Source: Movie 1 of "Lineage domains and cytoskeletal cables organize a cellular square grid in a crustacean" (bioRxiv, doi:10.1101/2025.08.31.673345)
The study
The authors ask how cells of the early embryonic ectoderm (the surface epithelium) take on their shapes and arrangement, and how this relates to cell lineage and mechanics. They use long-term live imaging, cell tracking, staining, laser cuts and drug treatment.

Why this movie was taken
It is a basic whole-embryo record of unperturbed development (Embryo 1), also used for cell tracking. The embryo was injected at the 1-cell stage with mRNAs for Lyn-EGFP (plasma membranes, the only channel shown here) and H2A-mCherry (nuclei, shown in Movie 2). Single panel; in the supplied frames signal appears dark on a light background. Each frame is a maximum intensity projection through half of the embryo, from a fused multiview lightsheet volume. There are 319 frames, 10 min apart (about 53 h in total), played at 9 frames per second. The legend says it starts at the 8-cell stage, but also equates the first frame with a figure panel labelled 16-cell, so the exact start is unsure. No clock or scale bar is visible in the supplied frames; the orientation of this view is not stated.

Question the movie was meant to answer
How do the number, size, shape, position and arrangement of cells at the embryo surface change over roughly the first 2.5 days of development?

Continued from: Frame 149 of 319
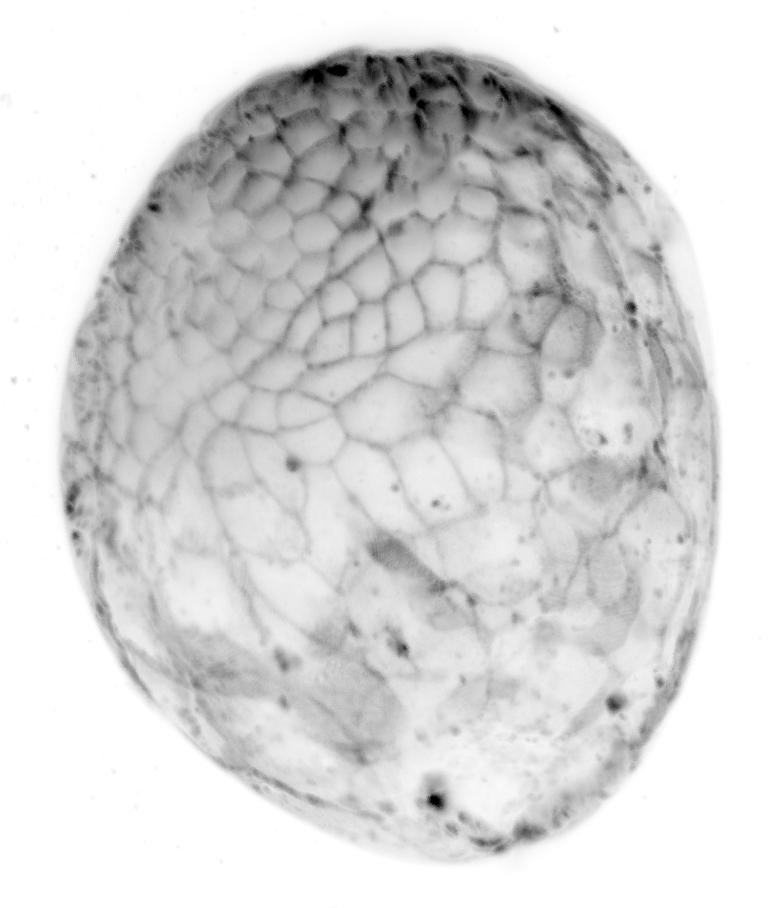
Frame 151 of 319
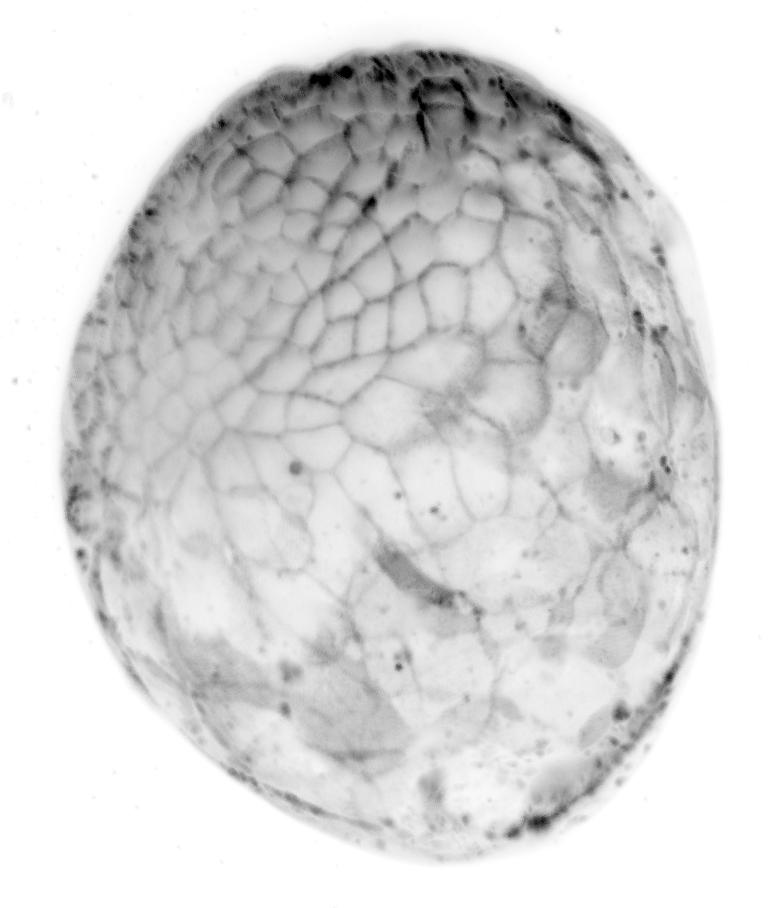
The broad cells outside the epithelium keep adjusting their contacts within minutes, while the sheet largely holds its layout. Sharp-edged, evenly grey patches between these cells change outline from frame to frame without becoming separate polygons. Thin cell margins sliding over one another would do this, since two stacked membrane layers give more Lyn-EGFP signal; that restores overlap as a good explanation for such pale patches. The newly formed dense strip at the lower margin becomes a more even, curved band between two pale cells, so it too may be an overlap or a narrow cell. It is not the earlier strip, which had already shrunk to spots, so it says nothing about that cell's fate.

Near the opposite margin, a dense-faced cell bulges into a rounder outline, possibly preparing to divide, though no furrow is visible. On the flank side of the sheet, large pale cells appear to give way to smaller polygons, probably through division. The short rows of aligned contacts persist, but 20 min is too brief to call them stable.

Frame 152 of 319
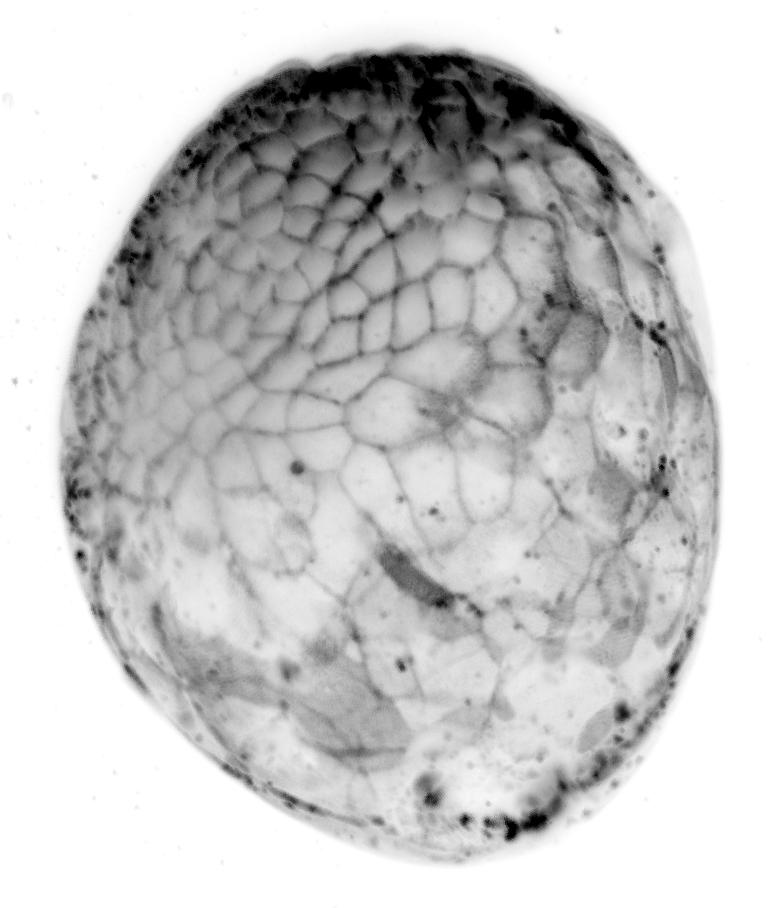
The epithelium holds its layout over these 10 min: the central polygons keep the same neighbours, the short rows of aligned contacts remain, and I see no convincing new division or loss of a cell. The contact network is therefore stable on this timescale, although that does not show whether it is under tension. The dense-faced cell that bulged earlier still has no furrow, so division remains only a possibility. One small, smooth cell near the upper shoulder becomes slightly flatter and more oval, too small a change to interpret.

The broad marginal cells keep their fringed borders, which fits slanting or overlapping contacts with folded membrane. Some grey patches between the outer cells shift outline again, while the new dense strip at the lower margin keeps its shape, which suits an overlap or a narrow cell.

Lyn-EGFP signal deepens across the whole upper end at once, which probably reflects imaging or view fusion rather than a sudden gain of membrane.

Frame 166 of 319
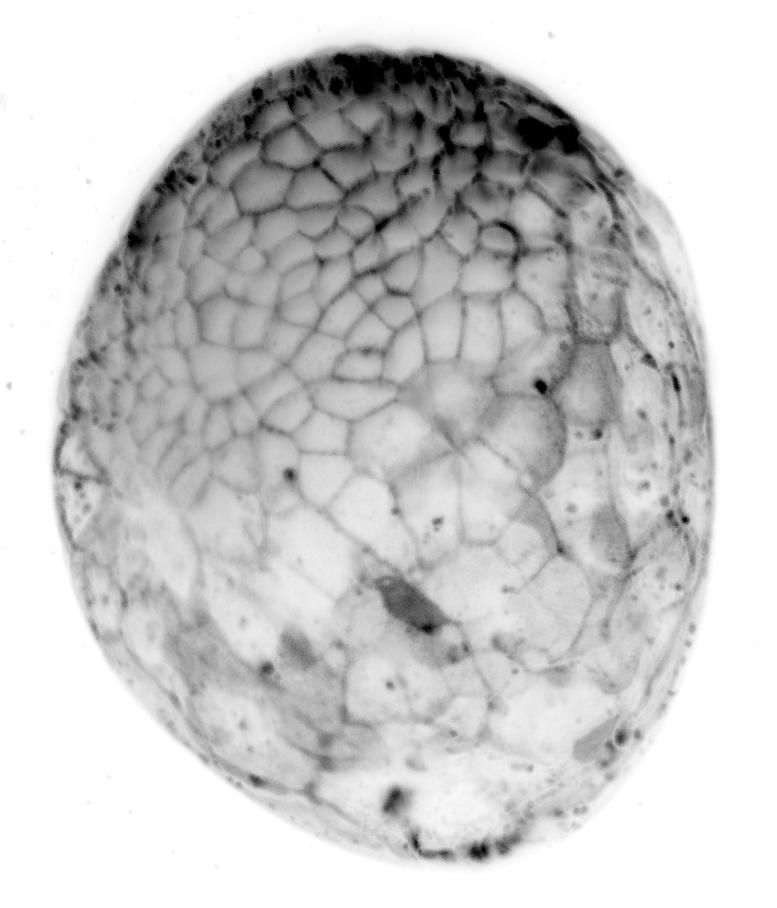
The epithelium keeps its basic layout over about 2.3 h while broad cells at its border tighten their contacts with it and with each other. A ladder-like row of tall, parallel cells persists, so these alignments outlast the 20 min I could judge before. A few contacts beside it subdivide in the last 50 min, probably from local divisions, but there is no sheet-wide round. In known *Parhyale* development the ectoderm later forms ordered rows; I cannot say this row is their precursor.

Along the flank margin, a ruffled, membrane-rich border becomes straighter, and broad grainy-faced cells beyond it acquire clear, box-like outlines. Closing overlaps between cells, perhaps under tension, would fit. Scattered dense spots nearby give way to one compact Lyn-EGFP body, perhaps gathered membrane or debris; ingression is not shown.

The dense strip at the lower margin widens into a broad patch, so whatever it is, it is not shrinking; growing overlap of two cells would fit. Upper cells shift toward the sheet's centre, but much of that could be whole-embryo turning, which also exposes more small polygons there.

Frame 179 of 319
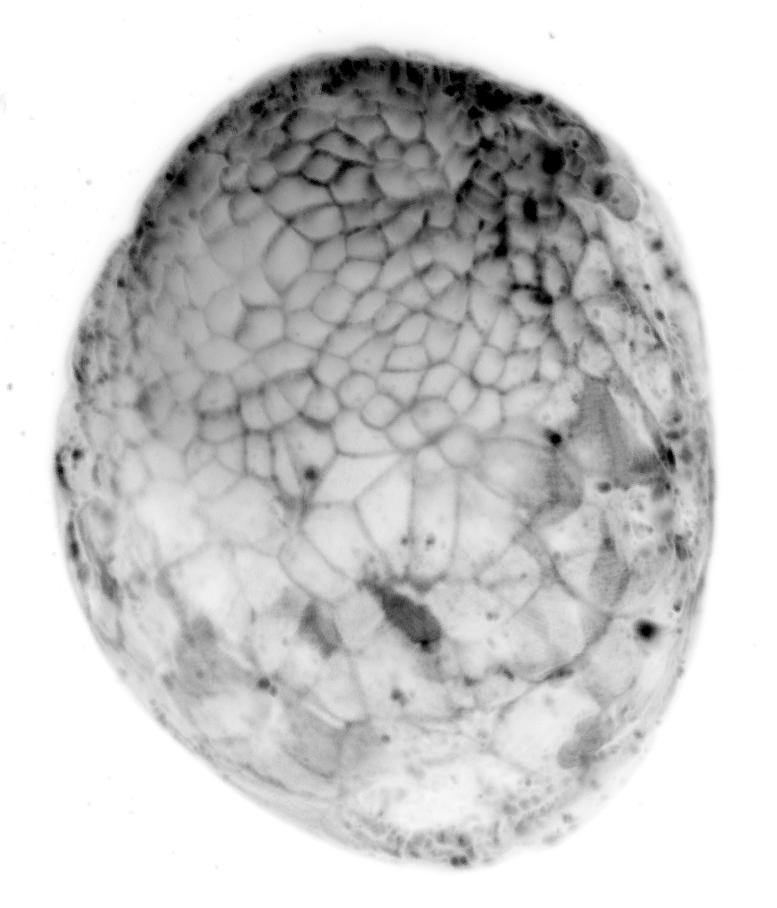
The epithelium runs another round of division, concentrated along its flank side, and its edge crowds toward the broad outer cells. The ladder-like row keeps its shape for about 40 min. Cells in and around it then round up by 70–90 min, and small, paired, probably sister cells appear. By 130 min a mosaic of small polygons fills the area. This corrects my view of that row as lasting: division, probably with some rearrangement, has broken it up. New upright contacts form short rows elsewhere along the lower edge, so alignment seems to arise and dissolve locally.

Below this edge, large pale cells lengthen into wedges pointing toward the sheet. Sheet cells shift toward them while the dense strip hardly moves, so whole-embryo turning is not the only cause; crowding by dividing cells or pulling by the outer cells could contribute.

On the upper shoulder, small cells with intense Lyn-EGFP borders cluster from about 70 min. Constriction or stacked layers could explain this; ingression is unproven. Nearby, a grey, serrated patch persists and grows taller, consistent with overlapping cell margins.

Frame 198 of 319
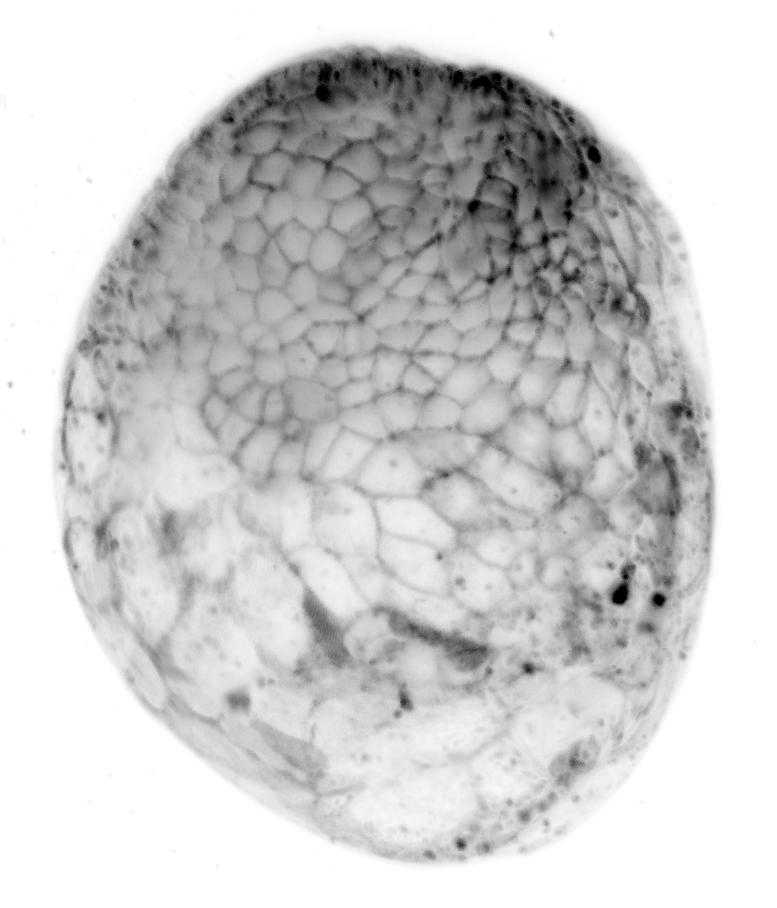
The epithelium is enlarging into its broad lower border, with marginal cells rounding, dividing and packing against it. The long wedges lose their fan shape within 30–60 min, and small rounded cells, some apparently paired, occupy their place by about 100 min. The wedges were therefore transient, and the rounding argues against a steady pull from the outer cells. The probable daughters then broaden into pale polygons with continuous contacts, presumably by flattening after division.

The dense patch ahead of this edge changes little for about 100 min, then thins into a long oblique strip as pale cells approach. Two overlapping cells sliding apart, or one cell being squeezed, could do this. The serrated patch near the flank shrinks within about 60 min and polygons later occupy much of its place, again consistent with closing overlaps.

Toward the upper shoulder, sheet cells form oblique rows with aligned contacts, while the densely bordered cluster gives way to a wider field of small polygons. Directional tension or oriented division could align them. Beyond the lower flank margin, cell outlines fade into speckled membrane, possibly very thin cells or debris.

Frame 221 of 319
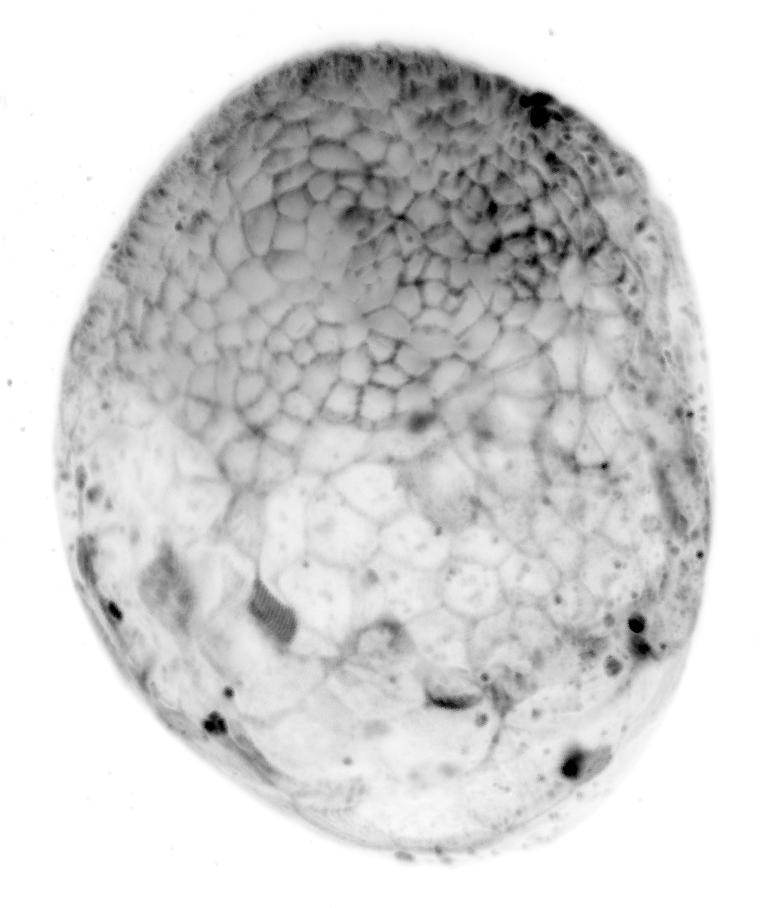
The epithelium divides again while its broad lower region spreads and relaxes, so the difference between the two sharpens. Upper sheet cells keep their polygons for about 2 h. Small, round cells with thick Lyn-EGFP borders then appear in clusters, most clearly in the last 80 min, and the oblique rows become harder to follow, again suggesting that division reshuffles alignment. Below them, elongated pale cells become rounder polygons with fainter contacts, which fits flattening. Known *Parhyale* embryos set a condensing germband apart from thin extraembryonic cells, but I cannot assign these fates here.

At the advancing lower edge, one dense strip shortens within about 80 min, becomes lobed by 2.5 h and ends as a small crescent. The neighbouring oblique strip becomes a compact block. Closing overlaps, retraction or covering by neighbours could explain both; fragmentation also makes cell death possible for the first. Polygons now resolve in some of the speckled flank area, weakening the debris explanation. Internal puncta in these cells may be endosomes.

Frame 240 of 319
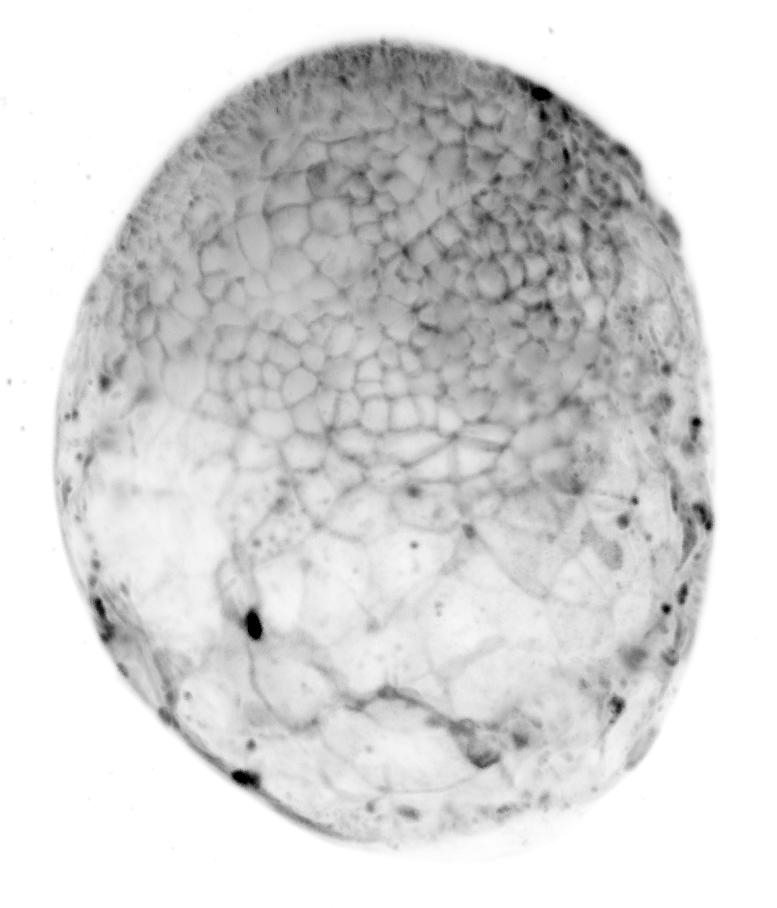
The lower epithelium is flattening further as the denser sheet spreads toward it, sharpening the contrast between them. The rounded pale polygons hold for about 100 min, then broaden and their Lyn-EGFP contacts thin, as expected if the cells become squamous. In the last hour, cells along the sheet's lower margin become lens-shaped, stretched parallel to the border. Tension along that border, perhaps an actomyosin cable, could do this, as could crowding from above, where small polygons continue to multiply.

The compact block ahead of these cells, finely striated as if its membrane were folded, condenses within 30 min. It narrows to a teardrop, briefly pinches into two beads around 130 min, and ends as a small oval. Cell death or extrusion now seems likelier than the sliding apart I suggested earlier, though neither is proven. A thin seam develops from it and by the end runs to the former crescent, now a lobed cap, probably marking where pale cells abut the outer cells.

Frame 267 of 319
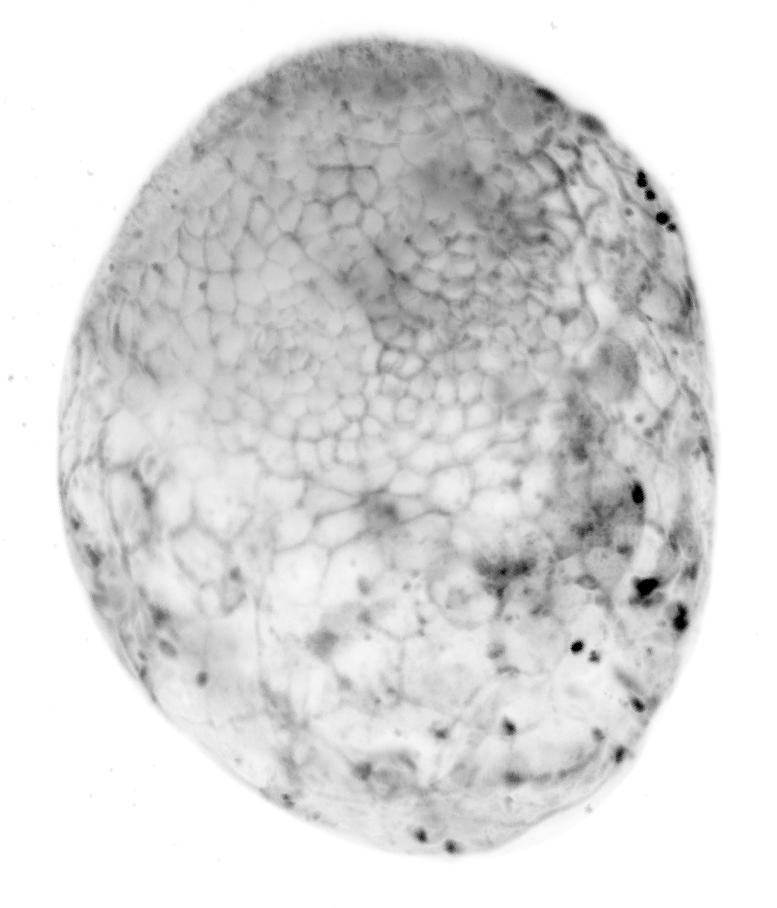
The denser sheet keeps advancing as its cells divide, while the thin cells ahead of it become disorganised. The lens-shaped cells relax into rounder polygons within about 50–90 min, so any tension stretching them was transient or was relieved by rearrangement. Behind them small polygons, probably daughters, multiply and partly line up in short arcs by 3 h. A surface-only map of this embryo (Movie 4), recognisable from the same cells, shows what this could become: higher in the sheet, a few ectoderm cells already stand in single file as the start of the midline, with a wedge of neighbours at the end of the file. Known *Parhyale* ectoderm forms such a grid of rows and columns (PMC5929908). In the projection that area is growing hazy.

The dense oval shrinks to a speck by about 3 h, beside a small ring-like pale outline, and is then hard to follow. This supports cell death and clearance, perhaps by engulfment, though sinking is possible. The seam breaks up within about 90 min, so I was wrong to treat it as a defined boundary.

Ahead of the flank margin, a broad grey wedge holds for about 3 h while a beaded seam forms at its edge. In the last 90 min it gives way to ragged, Lyn-EGFP-dense clumps. Contraction crumpling a thin cell would fit, as would death or overlapping layers.

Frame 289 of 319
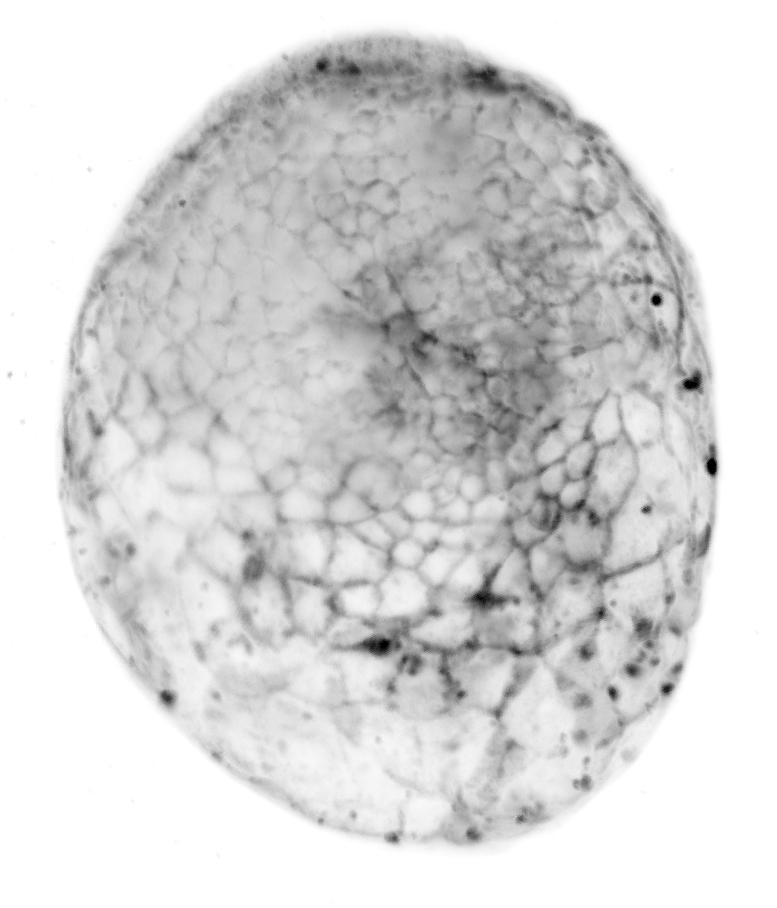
The denser sheet keeps extending into the pale outer region, and its ectoderm is ordering into a grid that this projection largely hides. The surface-only map of this embryo (Movie 4) shows, over the same period and place, a clean epithelium. Its midline file lengthens as cells from the wedge at one end slot into it, and cells on either side line up in rows. Here that territory only looks hazier, with crinkled contacts and a dark oblique band close to the mapped midline. The haze therefore probably comes from membrane below the surface added to the ectoderm's own, rather than from a sheet that has lost its order.

At the flank margin, the ragged patches give way within about 40 min to angular cells with distinct contacts. That makes death an unlikely explanation for most of them and favours overlap or temporary contraction. A dense Lyn-EGFP band forms where several of these cells meet by 70 min, loosens, condenses into a wedge at about 2.5 h, then largely disperses. Repeated contraction would fit, though successive cells could be responsible.

Small polygons, probably daughters of local divisions, occupy this flank by the end, some aligned obliquely beside large pale cells. Dense bodies cluster in one lower cell, perhaps as engulfed debris.

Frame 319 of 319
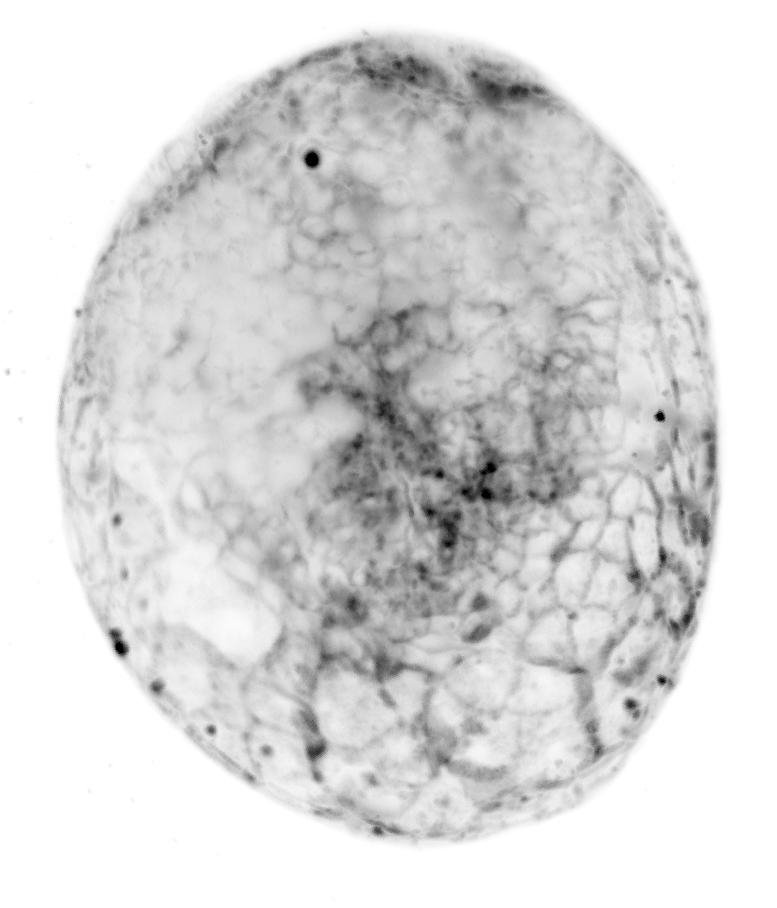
The embryo is building an ordered ectodermal grid over deeper material, so this projection shows a tangled territory where the surface is in fact becoming regular. Over 5 h, crinkled Lyn-EGFP contacts spread from the centre toward the lower margin and obscure many small polygons; in the last 50 min, dense spots cluster among them. The surface-only map of this embryo (Movie 4) continues through this period with near-square cells in rows on both sides of a lengthening single-file midline. Cells or membrane beneath the ectoderm are thus the likeliest source of the tangle. Known *Parhyale* gastrulation brings cells below the ectoderm, but their identity and any dying cells cannot be read here.

Beside it, small flank cells form oblique rows by about 2.5–4 h, then appear broader and less ordered in this view; turning away at the curved edge could contribute. A dense, curved seam below them changes shape, straightens by about 3.3 h, then breaks up, perhaps through contraction and release.

On the opposite lower flank, a pale patch almost without contacts emerges, probably a very thin cell over yolk. Overall, cleavage has turned a few large blastomeres into many small cells, ordered at the centre, beside broad peripheral ones.

